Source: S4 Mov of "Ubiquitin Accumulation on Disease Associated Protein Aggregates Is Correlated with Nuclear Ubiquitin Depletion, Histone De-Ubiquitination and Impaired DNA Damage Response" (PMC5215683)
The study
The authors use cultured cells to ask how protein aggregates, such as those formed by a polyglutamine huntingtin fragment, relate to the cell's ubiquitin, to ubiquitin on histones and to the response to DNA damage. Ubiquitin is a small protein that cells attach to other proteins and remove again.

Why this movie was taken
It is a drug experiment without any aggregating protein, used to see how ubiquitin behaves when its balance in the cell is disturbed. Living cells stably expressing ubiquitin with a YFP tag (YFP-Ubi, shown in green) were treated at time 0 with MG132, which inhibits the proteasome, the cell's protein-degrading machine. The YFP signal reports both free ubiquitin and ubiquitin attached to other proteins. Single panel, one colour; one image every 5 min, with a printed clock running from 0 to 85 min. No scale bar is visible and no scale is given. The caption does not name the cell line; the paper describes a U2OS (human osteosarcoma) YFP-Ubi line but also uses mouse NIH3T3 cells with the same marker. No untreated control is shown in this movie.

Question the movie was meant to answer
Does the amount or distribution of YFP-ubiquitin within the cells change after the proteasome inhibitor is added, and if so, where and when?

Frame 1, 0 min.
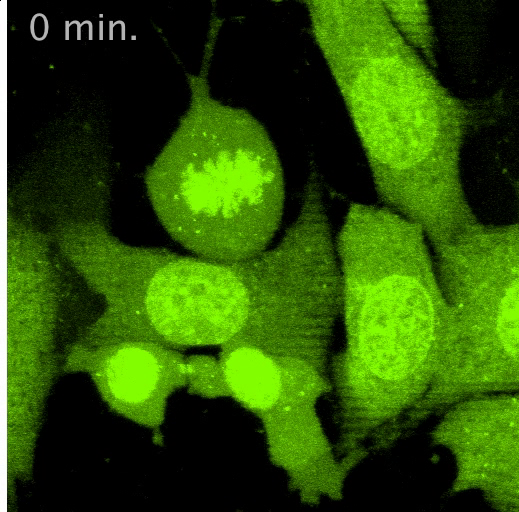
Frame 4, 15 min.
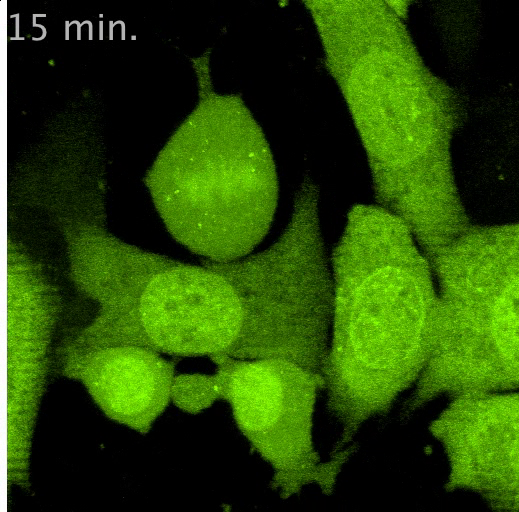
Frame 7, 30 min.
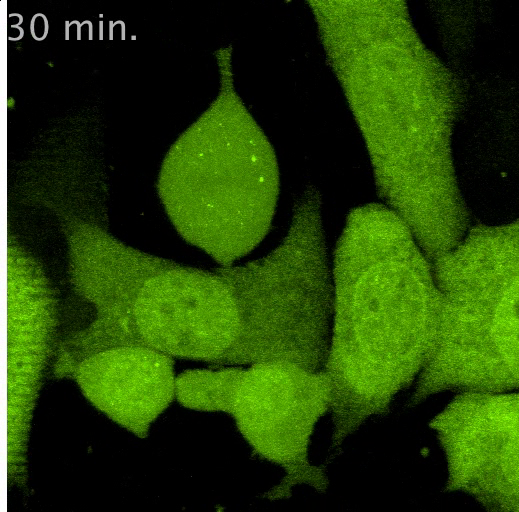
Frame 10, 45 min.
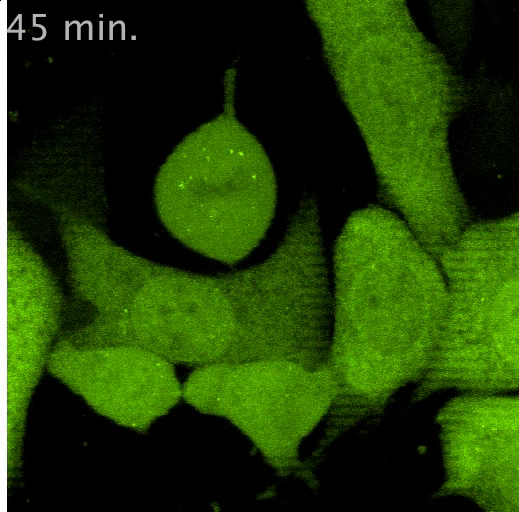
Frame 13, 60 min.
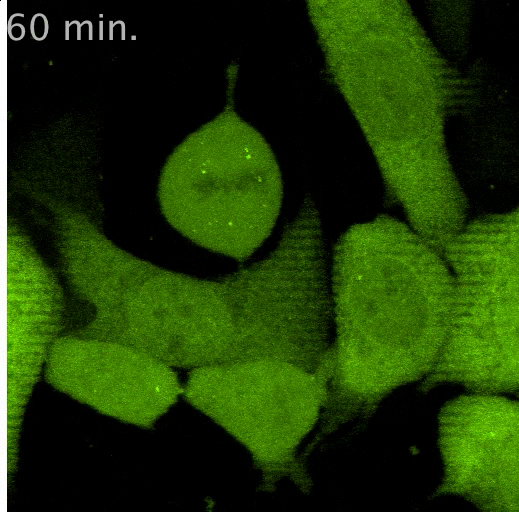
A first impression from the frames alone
Ubiquitin-rich mitotic chromosomes lose the mark within 25 min of MG132 and become a negative image. The chromosomes start near display saturation, dim clearly by 10 min, match the cytoplasm at 25 min and are a dark plate by 45 min, while the cytoplasm changes little early on. Uniform bleaching cannot invert this contrast. Two points stand out. Condensed chromosomes carry strong ubiquitin signal although ubiquitinated H2A is reported to be low at metaphase. The signal also turns over in minutes, which implies active deubiquitination and re-attachment on compact chromatin. Probably the drug starves re-attachment by trapping ubiquitin elsewhere. The carrier protein is unknown.

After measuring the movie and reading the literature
Proteasome drug precedes ubiquitin loss from mitotic chromosomes
In the one dividing cell filmed after a proteasome blocker was added, the ubiquitin label that was concentrated on the chromosomes was gone within about half an hour, leaving them darker than the rest of the cell.

The test that would settle cause, vehicle-treated metaphase cells filmed in the same session with a DNA label, does not exist in this paper, and there is one treated mitotic cell. Everything below is n = 1 for the drug.

That cell starts with chromosomes brilliantly labelled by YFP-ubiquitin. After MG132 they fade in place. Plate over cytoplasm goes from at least 1.81 at 0 min to 1.04 at 25 min, 0.80 at 45 min and 0.68 at 85 min, with cytoplasm flat at first. The chromosome mass also narrows, so I integrated a wide box: the excess falls 85% by 20 min and is negative by 30 min. Puncta stay equally sharp throughout. Bleaching or lost focus does not make a negative image. The observation is confirmed.

Controls are useful but imperfect. In the untreated S1 movie 1 of 1 metaphase cells keeps bright chromosomes into anaphase, yet its excess also drops 34% in 20 min. Some loss therefore needs no drug. In S2, 1 of 1 mitotic cells with non-conjugatable ubiquitin has dark chromosomes, ratio 0.82-0.84. The treated plate reaches and passes that value, suggesting that almost all visible conjugated ubiquitin has left; ending below it implies that compaction or plate thickness contributes too. Sessions and display scales differ.

The loss is not special to mitosis: 3 of 3 interphase nuclei fall to 0.61-0.65 beyond the field-wide fading. Daughter nuclei fade as well, but untreated daughters do so too, so they are not evidence for the drug.

The simplest explanation is known. Ubiquitin is limiting, blocked proteasomes leave it on undegraded proteins, and histones are deubiquitinated (review). The source paper says MG132 causes rapid loss of histone ubiquitination and cites this movie. Its S3 Fig C already shows, by photobleaching, ubiquitin turnover on condensed chromatids, the first reader's second point. Starved attachment is favoured but not separated from increased removal, and the missing signal was not seen to reappear in cytoplasm.

What is left is small: the undescribed time course and inversion on mitotic chromosomes. Searches found no prior report, but the key 2006 primary paper was unreadable. Strong chromosome signal sits awkwardly with reported mitotic loss of H2A and H2B ubiquitin; the carrier is unknown, and mouse cells may differ. MG132 is commonly used to hold cells in metaphase (general knowledge), so a replicated test is worthwhile. I score it as a new case of a known kind.

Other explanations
1. Normal decline during metaphase, without drug: untreated S1 chromosomes lose 34% of excess in 20 min, and H2A/H2B are reported deubiquitinated around mitotic entry. Against: 85% loss and inversion here, while S1 chromosomes remain bright into anaphase. n = 1 against 1. 15% as main cause; a contribution is likely.
2. Uniform photobleaching: field falls 40% over 85 min but cannot invert a ratio. Selective bleaching of a bound pool is unlikely given exchange in minutes, but laser dose in S1 is unknown. 5%.
3. Plate leaving focus, rotating or narrowing: wide-box excess also goes to zero and below, puncta stay sharp, position is held. No DNA label. 3%.
4. Drug-raised deubiquitinase activity instead of starved attachment: fits equally in these pixels. 25% as mechanism.
5. Display scaling or YFP artefact: cannot invert local contrast inside a frame. 1%.

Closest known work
Nearest: PMC5215683 (source, opened). Same: MG132 nuclear/histone ubiquitin loss, chromosome enrichment, turnover on condensed chromatids by FRAP. Left as new: only the undescribed time course and inversion on mitotic chromosomes, in 1 cell.
PMC1613237 (opened): proteasome inhibition moves ubiquitin from nucleus to cytosol in parallel with histone deubiquitination, limited free pool; cites Mimnaugh 1997. Returned passages contain nothing on mitotic cells.
Dantuma 2006 J Cell Biol: from memory probably the paper's ref 19; the id I tried (PMC2063784) was not in the open collection. Not read, so a mitotic example there cannot be excluded.
PMC2373781 (opened): H2A globally deubiquitinated at G2/M; cites loss of ubiquitinated H2A and H2B at metaphase in Physarum. Differs: chromosomes here and in S1 carry strong YFP-ubiquitin.
PMC7958346 (opened): H2Bub1 undetectable from prometaphase until cytokinesis/early G1 in human cells. Same contrast.
PMC10047310 (opened): USP16 acts on H2A in mitosis; Ser552 not conserved in mouse.
PMC9368973 (opened): a centromeric H2B ubiquitin pulse in mitosis, much smaller in extent.

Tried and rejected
Automatic thresholding failed near ratio 1; replaced by oriented boxes. Hand-set cytoplasm ROIs for nuclei were unreliable (for example daughter L at 45 min, ratio 3.48), so ratios there are not used. My first statement that daughter nuclei show the drug effect is withdrawn: untreated S1 daughters also lose nuclear enrichment (about 1.6 to 1.35), so only the 3 interphase nuclei support it. S1 nuclear values after 85 min include edge or thin-cell fragments and are not used. Redistribution to cytoplasm could not be shown. Rates in mitotic and interphase cells were not ranked: different geometry, n = 1 against 3. Ten literature searches returned no title or opening on proteasome-inhibitor loss of ubiquitin from mitotic chromosomes; open-access only.

